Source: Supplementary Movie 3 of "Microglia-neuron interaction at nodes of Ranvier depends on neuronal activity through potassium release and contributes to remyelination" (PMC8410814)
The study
The authors ask whether microglia, the resident immune cells of the central nervous system, interact with axons at nodes of Ranvier (short unmyelinated gaps along myelinated axons). They image mouse tissue in healthy, demyelinated and remyelinating conditions.

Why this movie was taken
It is the demyelination example in a set of one-hour in vivo movies that also covers sham and remyelinating animals. The dorsal spinal cord of a living, anaesthetised CX3CR1-GFP/Thy1-Nfasc186mCherry mouse was filmed by two-photon microscopy through a glass window, 7 days after lysophosphatidylcholine (LPC) injection, which causes a focal loss of myelin. The field lies in tissue next to the lesion (within 250 µm), where nodes are still preserved. Green: microglia (GFP). Red: nodes of Ranvier (Nfasc186mCherry). Nodes touched by microglia at the start were chosen for filming. The arrowhead, added by the authors, points to the node followed. Single panel, 7 frames, one every 10 min for 1 h; frames were realigned to correct for movement. Scale bar 10 µm.

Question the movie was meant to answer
How does the spatial relation between microglia and the marked node behave over one hour in tissue beside a demyelinated lesion?

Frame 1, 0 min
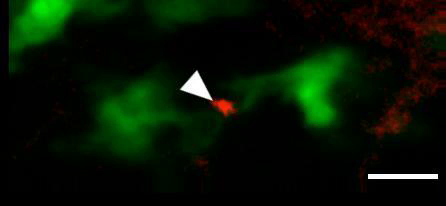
At a node of Ranvier, the axon is bare of myelin and packs the sodium channels that regenerate each action potential. Neurofascin-186 is part of the adhesion scaffold holding those channels in place, so the compact Nfasc186-mCherry cluster, about 3 µm across, reports a node that is still assembled despite the LPC lesion nearby. Around it are CX3CR1-GFP cells, taken here as microglia, although infiltrating monocyte-derived cells near a lesion can also carry this reporter. In healthy tissue, microglia hold their somata fairly still while their fine processes extend and retract within minutes, sampling axons, synapses and glia. The experiment asks whether a microglial process stays at one node for an hour when demyelination next door gives these cells other things to respond to.

At the start, the node sits between two microglia. One sends a tapering, forked process from a thick cell body, and its lower branch ends right beside the node. The other, more diffuse cell spreads faint extensions toward the node's opposite side. The thick, sparsely branched shapes would fit a reactive state, though blur hides fine processes. The node was chosen as contacted, but the dim process tip abuts it without clear overlap, so true membrane apposition cannot be confirmed here.

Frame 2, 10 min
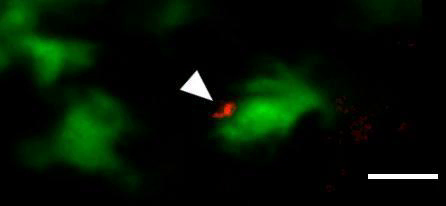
The microglial contact at this node has been reorganised rather than lost, but the node and its surroundings have mostly slid past each other. The cell that reached the node with a slender forked process now has its thick, bright part against it: its main mass lies about 7 µm closer, a blunt lobe extends just below the node, and thinner branches fan out above. The cell on the other side has moved almost as far in the same direction, 6–7 µm, which takes its body away from the node, and the nearest patch of background mCherry signal has moved about 5 µm likewise. The two cells have therefore kept their distance from each other. Movement of this axon relative to the tissue around it, by shear or a tilt of the imaged plane in a breathing animal, probably accounts for most of the approach. Cell migration does not have to be invoked.

What belongs to the cell itself is probably its change of outline, in which the fork has given way to a lobe and a fan of branches. Actin-driven remodelling could do this within 10 min, although much of the background mCherry signal and the other cell's faint extensions also disappeared, so a somewhat different depth may be in view.

Nfasc186 remains clustered, slightly more elongated, so the node scaffold shows no clear sign of breaking up. Closeness alone does not show whether the cell is sensing, protecting or attacking the node.

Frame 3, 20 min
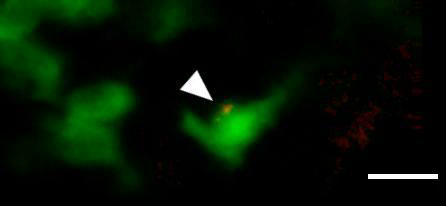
The microglial cell has deepened its contact with the node, now cradling it instead of lying to one side. Its bright mass has advanced another 5–6 µm and sits just beneath the node, a blunt arm reaches around 5 µm past it, and the branches that fanned out above are gone, leaving one tapering process behind. This would fit cytoplasm flowing forward into a leading protrusion while the rear arms retract. Unlike the previous shift, this one is not shared: the neighbouring cell and the background mCherry patch stayed within about 2 µm of their places. Lateral shear is therefore a weak explanation here, though a focus change remains possible because other cells also changed outline.

Nfasc186 now overlaps the GFP, supporting close apposition within the axial blur of the optics. The cluster has shrunk to roughly a third of its area and signal but stays in place. The background mCherry signal rose over the same interval, so weaker detection across the field does not explain the dimming. One frame cannot separate partial loss of the scaffold from defocus or a tilted axon, and nothing here shows engulfment.

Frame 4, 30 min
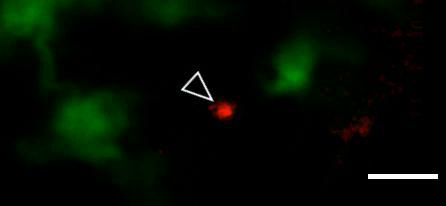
The microglial contact with this node has broken, at least in the imaged plane. The arm and bright mass that cradled the node are gone, what remains of the cell's GFP is centred about 11 µm away, and roughly 5 µm now separates its nearest edge from the node. The authors' open arrowhead marks this loss. The neighbouring cell has not moved in to replace it, and both it and the background mCherry patch stayed within about 1 µm, so lateral shear did not pull the contact apart.

The cell has not simply moved aside. Its visible area has fallen by about 60% and its summed GFP by about three quarters, a greater loss than the dimming of the neighbouring cell, so much of it has probably left the plane. Retraction of a process is fast enough to clear the node, since spinal microglia in slices retract tips at 2–3 µm/min (PMC7250868). Travel of a whole body is a poor fit: 11 µm in 10 min exceeds 60 µm/h, against about 3 µm/h for microglia migrating toward a cortical lesion (PMC13476746) and 13–19 µm/h for highly mobile reactive cells in slices (PMC12782555). Process retraction and a change of depth probably both contribute, so a contact above or below the plane could be missed.

Nfasc186 is again compact and bright, so the dimming at 20 min was not lasting scaffold loss; defocus is likelier. The node therefore outlasts the visible contact, which argues against removal by this cell.

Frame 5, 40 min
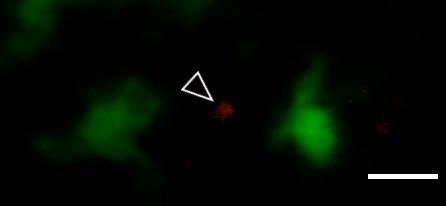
The node remains free of microglial contact in this plane. The cell that left has not returned: its visible bright mass lies about 8 µm from its previous position, now alongside the node. A tapering process lies where that mass was, and a short, faint extension points back toward the node but stops about 6 µm short. The cell's visible area has doubled since 30 min, so part of it has probably come back into the imaged depth. That, with some flow of cytoplasm along the cell, explains the shift better than migration of the soma at nearly 50 µm/h.

The opposite cell has come nearer, leaving a gap of about 8 µm, but it has not reached out. Its whole body has moved 3–4 µm toward the node and the background mCherry signal has moved about as far in the same direction, so the node and the surrounding tissue have probably slid partly back past each other. Neither cell therefore shows a clear attraction to the node.

Nfasc186 stays clustered in place but is dimmer. The GFP of the opposite cell and the other mCherry signal have dimmed too, so defocus or weaker detection is likelier than scaffold loss. So far, the contact has been transient, with no sign that the node was damaged by it.

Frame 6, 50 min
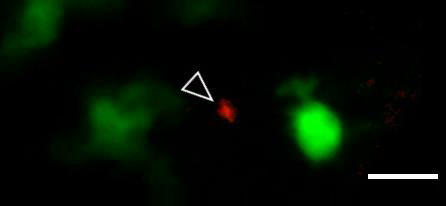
The node is still free of visible contact, and the cell that left it now holds its place and appears as a rounded body. Its centre has moved less than 1 µm, against about 8 µm in the previous interval. Both the long tapering process and the faint extension toward the node are gone, leaving a smooth, bright body about 7 by 8 µm, the size of a soma. A short forked protrusion now angles partly toward the node, ending about 6 µm away. The soma has probably come into focus, because GFP in the opposite and more distant cells brightened over the same interval, as did the node. Retraction of the old arms into the body, with a new protrusion growing, remains possible but cannot be separated from that change of depth.

The opposite cell is also brighter and more irregular, and a faint lobe now reaches within about 5 µm of the node. Its body has moved only about 1 µm, so this could be a real extension of 2–3 µm, or a thin lobe revealed as the signal rose.

Nfasc186 is slightly elongated and about twice as bright as at 40 min, having risen together with the GFP of several cells, supporting the view that its dimming was optical. The scaffold persists 20 min after contact was lost.

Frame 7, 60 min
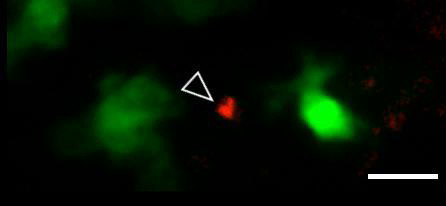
The microglial cell that left the node is sending out arms again, but contact has not visibly resumed by the end of the hour. Its rounded body has become angular, and the protrusion that was just emerging now has a broader base, splitting into one branch leading away from the node and a fainter one whose tip lies about 4 µm from it. The body has shifted only about 2 µm, so the cell is probably extending processes from a nearly stationary soma. That would fit renewed surveillance, although a slight depth change could also reveal the faint branch. The opposite cell changes outline but still stops about 5 µm short.

Nfasc186 remains compact and bright, although the surrounding mCherry signal also rose, so this is not evidence of scaffold gain. At this node, contact strengthened until 20 min, was lost by 30 min and was not visibly restored, while the scaffold persisted. One node cannot show whether demyelination caused that instability.

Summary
At a node of Ranvier, Nfasc186 helps hold sodium channels in place so the action potential can be regenerated. Microglia remodel their actin to probe such sites, and near injury they may become reactive and more mobile. Here a CX3CR1-GFP cell, probably microglial, met the node with a slender process at 0 min, had its thick part against it at 10 min and cradled it at 20 min, with GFP and Nfasc186 overlapping. By 30 min about 5 µm separated them, and most of the cell's GFP had left the imaged plane. The cell reappeared beside the node (40 min), showed a rounded soma (50 min) and put out branches that stopped about 4 µm short (60 min). The opposite cell made no visible contact after the first frame. Nfasc186 fluctuated in brightness yet stayed clustered.

Not all of this is cell movement. Between 0 and 10 min both cells and a background mCherry patch shifted 5–7 µm together relative to the node, and from 40 min they drifted back. The node and the surrounding tissue probably slid past each other. The sham movie shows a similar shared shift of 4–6 µm while contact is kept. The steps that belong to the contacting cell are its closer approach at 20 min and its loss from the node by 30 min.

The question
Partly answered. Contact at this node was intermittent: present at 0, 10 and 20 min, and absent in the imaged plane at 30, 40, 50 and 60 min. The decisive pair is 20 and 30 min, because the opposite cell and the mCherry patch shifted only about 1 µm while the cell left the node. Lateral shear therefore cannot explain the loss, but the cell's visible area also fell by about 60%, so a contact above or below the plane could be missed. The node outlasted the visible contact, so removal is not supported. In the sham and remyelinating example movies the authors mark contact in all seven frames, which fits a less stable contact beside the lesion. These are single chosen nodes, however, so they cannot show that demyelination caused the instability, and optical overlap does not prove membrane contact.

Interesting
1. The contacting cell's visible bulk shifts 11 µm and then 8 µm in successive 10 min intervals. That is about 50–70 µm/h, against 3 µm/h for microglia migrating toward a cortical lesion (PMC13476746) and 13–19 µm/h for highly mobile reactive cells in slices (PMC12782555). Process retraction, at 2–3 µm/min in spinal slices (PMC7250868), combined with different parts of the cell entering focus, is likelier than soma migration. An infiltrating monocyte-derived cell is also possible. Confidence is moderate. Faster volumetric imaging with a microglia-specific label such as P2ry12-CreER would separate these.

2. Nfasc186 dims during the closest contact (20 min), recovers by 30 min, and dims again without contact (40 min). Nodes in the sham and remyelinating movies also dim strongly and recover. Even after genetic deletion of Nfasc186 and ankyrin G, nodal Nfasc186 has a half-life of weeks to months (PMC6021167), so scaffold loss and repair within 10 min is improbable. Confidence in an optical cause is fairly high. Z-stacks with a constant axonal reference dye, followed by staining for sodium channels and Caspr, would test it.

3. Late in the hour, faint lobes from both flanking cells lie nearer the node without reaching it. Part of the opposite cell's approach is the shared tissue shift, and brighter signal may have revealed thin arms, so attraction by a local cue such as activity-dependent potassium or ATP release is only a weak possibility. Confidence is low. Comparing process direction at many nodes and random points, with axonal firing or microglial THIK-1 or P2Y12 blocked, would distinguish attraction from chance surveillance.

